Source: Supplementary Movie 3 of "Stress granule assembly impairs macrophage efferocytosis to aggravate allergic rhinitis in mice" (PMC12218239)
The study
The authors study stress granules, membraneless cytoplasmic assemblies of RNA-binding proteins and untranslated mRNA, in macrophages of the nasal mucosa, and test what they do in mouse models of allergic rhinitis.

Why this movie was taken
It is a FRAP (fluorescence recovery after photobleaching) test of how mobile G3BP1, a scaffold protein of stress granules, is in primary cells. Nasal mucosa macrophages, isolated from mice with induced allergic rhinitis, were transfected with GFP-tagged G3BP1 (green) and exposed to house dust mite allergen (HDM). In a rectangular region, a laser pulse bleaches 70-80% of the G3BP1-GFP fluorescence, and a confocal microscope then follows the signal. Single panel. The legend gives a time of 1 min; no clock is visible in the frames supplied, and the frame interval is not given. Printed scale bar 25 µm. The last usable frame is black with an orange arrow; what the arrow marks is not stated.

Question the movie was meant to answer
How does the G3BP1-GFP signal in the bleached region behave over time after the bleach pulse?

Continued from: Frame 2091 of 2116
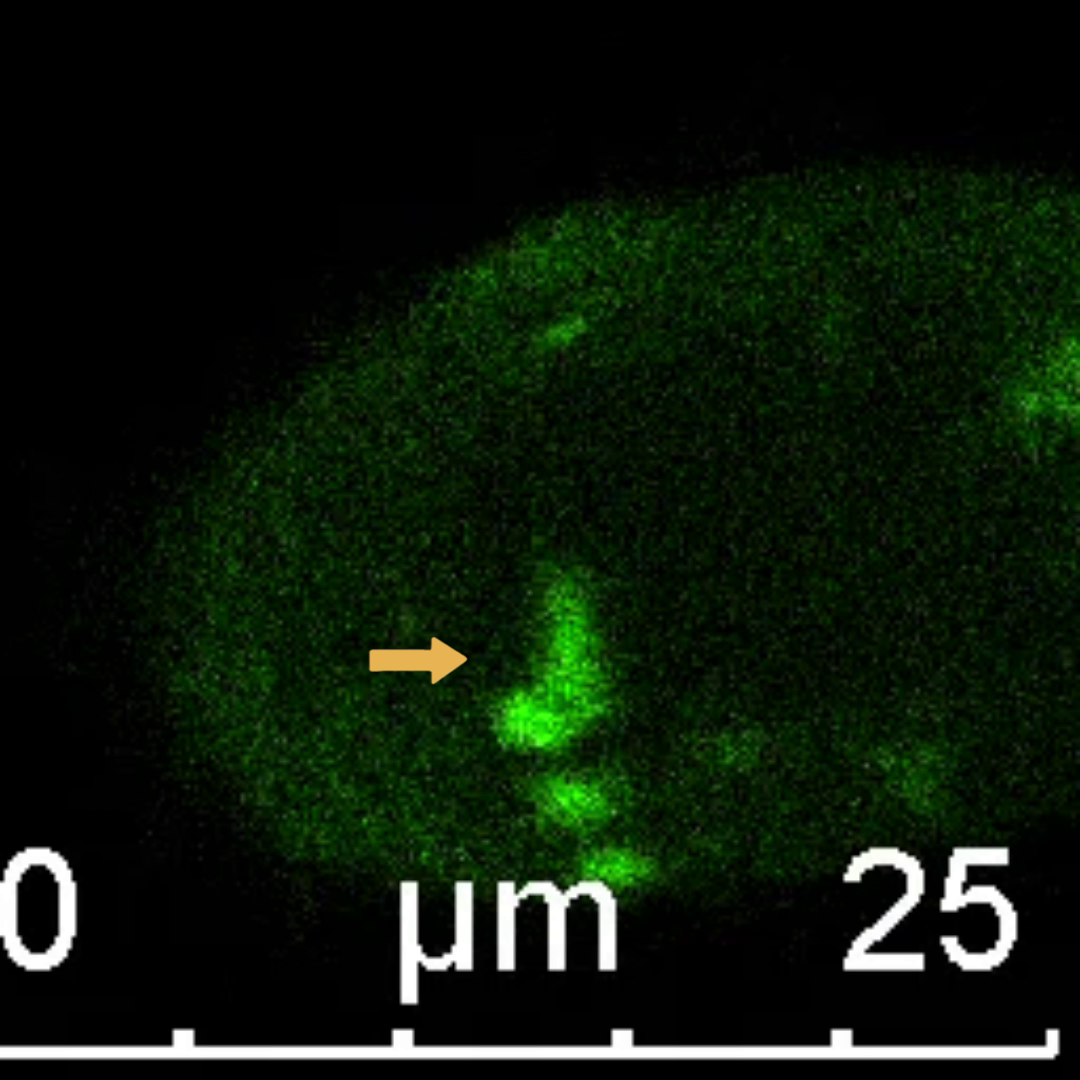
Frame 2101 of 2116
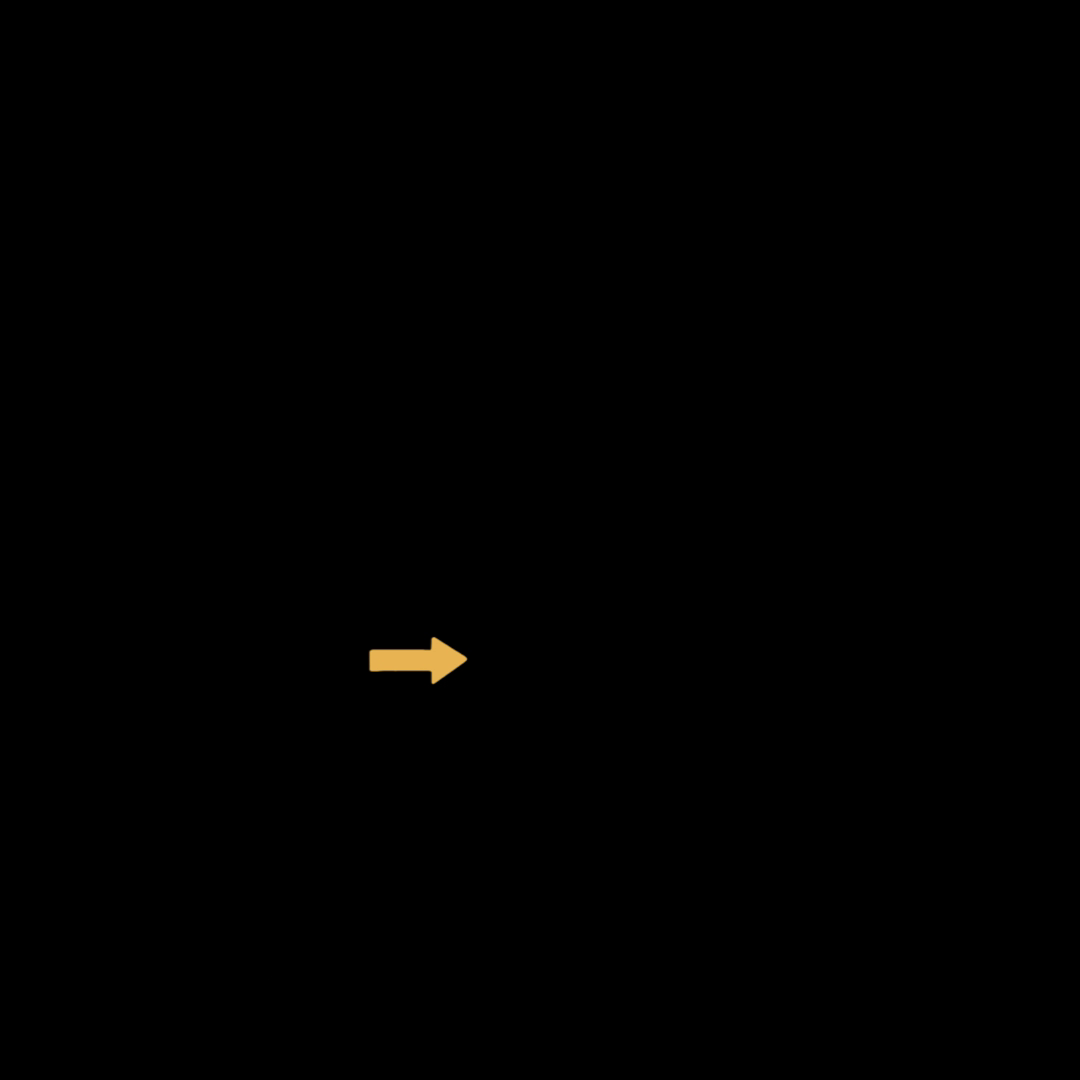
The macrophage's G3BP1-GFP granules have not dissolved or been bleached here: the cell, dilute pool and printed scale bar all vanish at once, leaving only the added arrow, so the recording has simply ended and the black frame carries no biology.

In the last real image, the bleached segment is still refilled to about half of its displayed loss, dimmer than the rounder neighbour, with the notch between them intact and the smaller granules present. Its speckle and the faint cytoplasmic patches differ only slightly from the images just before it, as expected of noise rather than a late change in the granules.

The conclusion stands: some G3BP1 is mobile within a lasting assembly, and part of it exchanges too slowly to finish refilling before the recording stops.

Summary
G3BP1 helps hold stress granules together by binding RNA and itself. Molecules can enter and leave while the assembly persists. This macrophage begins with an elongated granule about 3 µm long touching a rounder body (about 4 µm together), plus two smaller granules and a dilute pool. Their identity rests on G3BP1-GFP alone.

The bleach falls between frames 91 and 101, darkening the middle and base of the elongated granule. A dim bridge returns within the next few images, and about a fifth of the displayed loss is regained by frame 161, a third by 421 and nearly two fifths by 631. The granule's total signal is then almost level, but the segment keeps gaining slowly, to about half by the end, while the unbleached upper end fades. G3BP1 probably goes on mixing along the granule, although a slight tilt could add to this. Granule outlines and the notch between the touching bodies largely persist, so unbleached G3BP1 replaces dark molecules without dismantling the granule. The image ends before 2101. Without a frame interval, these stages cannot be converted to seconds; the legend gives only 1 min.

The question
After the pulse, the G3BP1-GFP signal drops by about three quarters, recovers quickly and then ever more slowly, and is still creeping upward at about half recovery when the recording stops. Frames 91 and 101 bracket the loss, 101–421 show the main recovery, and 631–2091 the slow phase, which is visible only after averaging images. Frames 1 and 2091 compare the starting and refilled states.

The movie answers clearly that recovery occurs and is incomplete, but only partly how mobile G3BP1 is. These shares are relative to a baseline at the display ceiling, so they are upper limits for this one granule. The pulse removed roughly a tenth of the displayed fluorescence in this section, too little to explain most of the shortfall, so slow or bound G3BP1 probably dominates. Other work differs on speed: half-times of 2–3 s with almost no immobile fraction in arsenate-stressed U2OS cells (PMC4344486), but about 18–35 s in arsenite-stressed ones (PMC5014549). In the same study's recordings of RAW 264.7 macrophages, one bleached granule regained about half its displayed loss under HDM and about four fifths under arsenite. Single granules of different size and bleached area cannot separate the stimulus from geometry, and with no cell lacking HDM the allergen's effect on mobility is untested.

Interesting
First, the touching bodies keep their notch and a brightness step while G3BP1 exchanges. They may be separate condensates with viscous or RNA-stiffened cores; overlap in depth is possible. The persistence is clear, the cause uncertain. Three-dimensional imaging and bleaching one whole body would show whether they connect and exchange.

Second, the small granule at the cell edge slides along the margin by about 0.7 µm in all, mostly between frames 1171 and 1531, then slips back slightly; its neighbour moves about 0.3 µm away from the pair, which barely moves. I am fairly confident of the displacement, though the scale label partly covers the edge granule. Transport, cytoskeletal flow or drift through focus could explain it. In other cells, small granules need microtubules to join into larger ones (PMC5014549). Tracking in three dimensions with labelled microtubules and actin, with and without nocodazole or latrunculin, would test this.

Third, the faint G3BP1 patches near the opposite edge flicker in single images, but averaging shows that the two main ones last throughout and a smaller spot beside them recurs at slightly shifting positions. They look like small lasting assemblies rather than ones that form and disperse. Co-imaging poly(A) RNA or another granule protein in z-stacks, plus cycloheximide, would help decide whether they are stress granules.

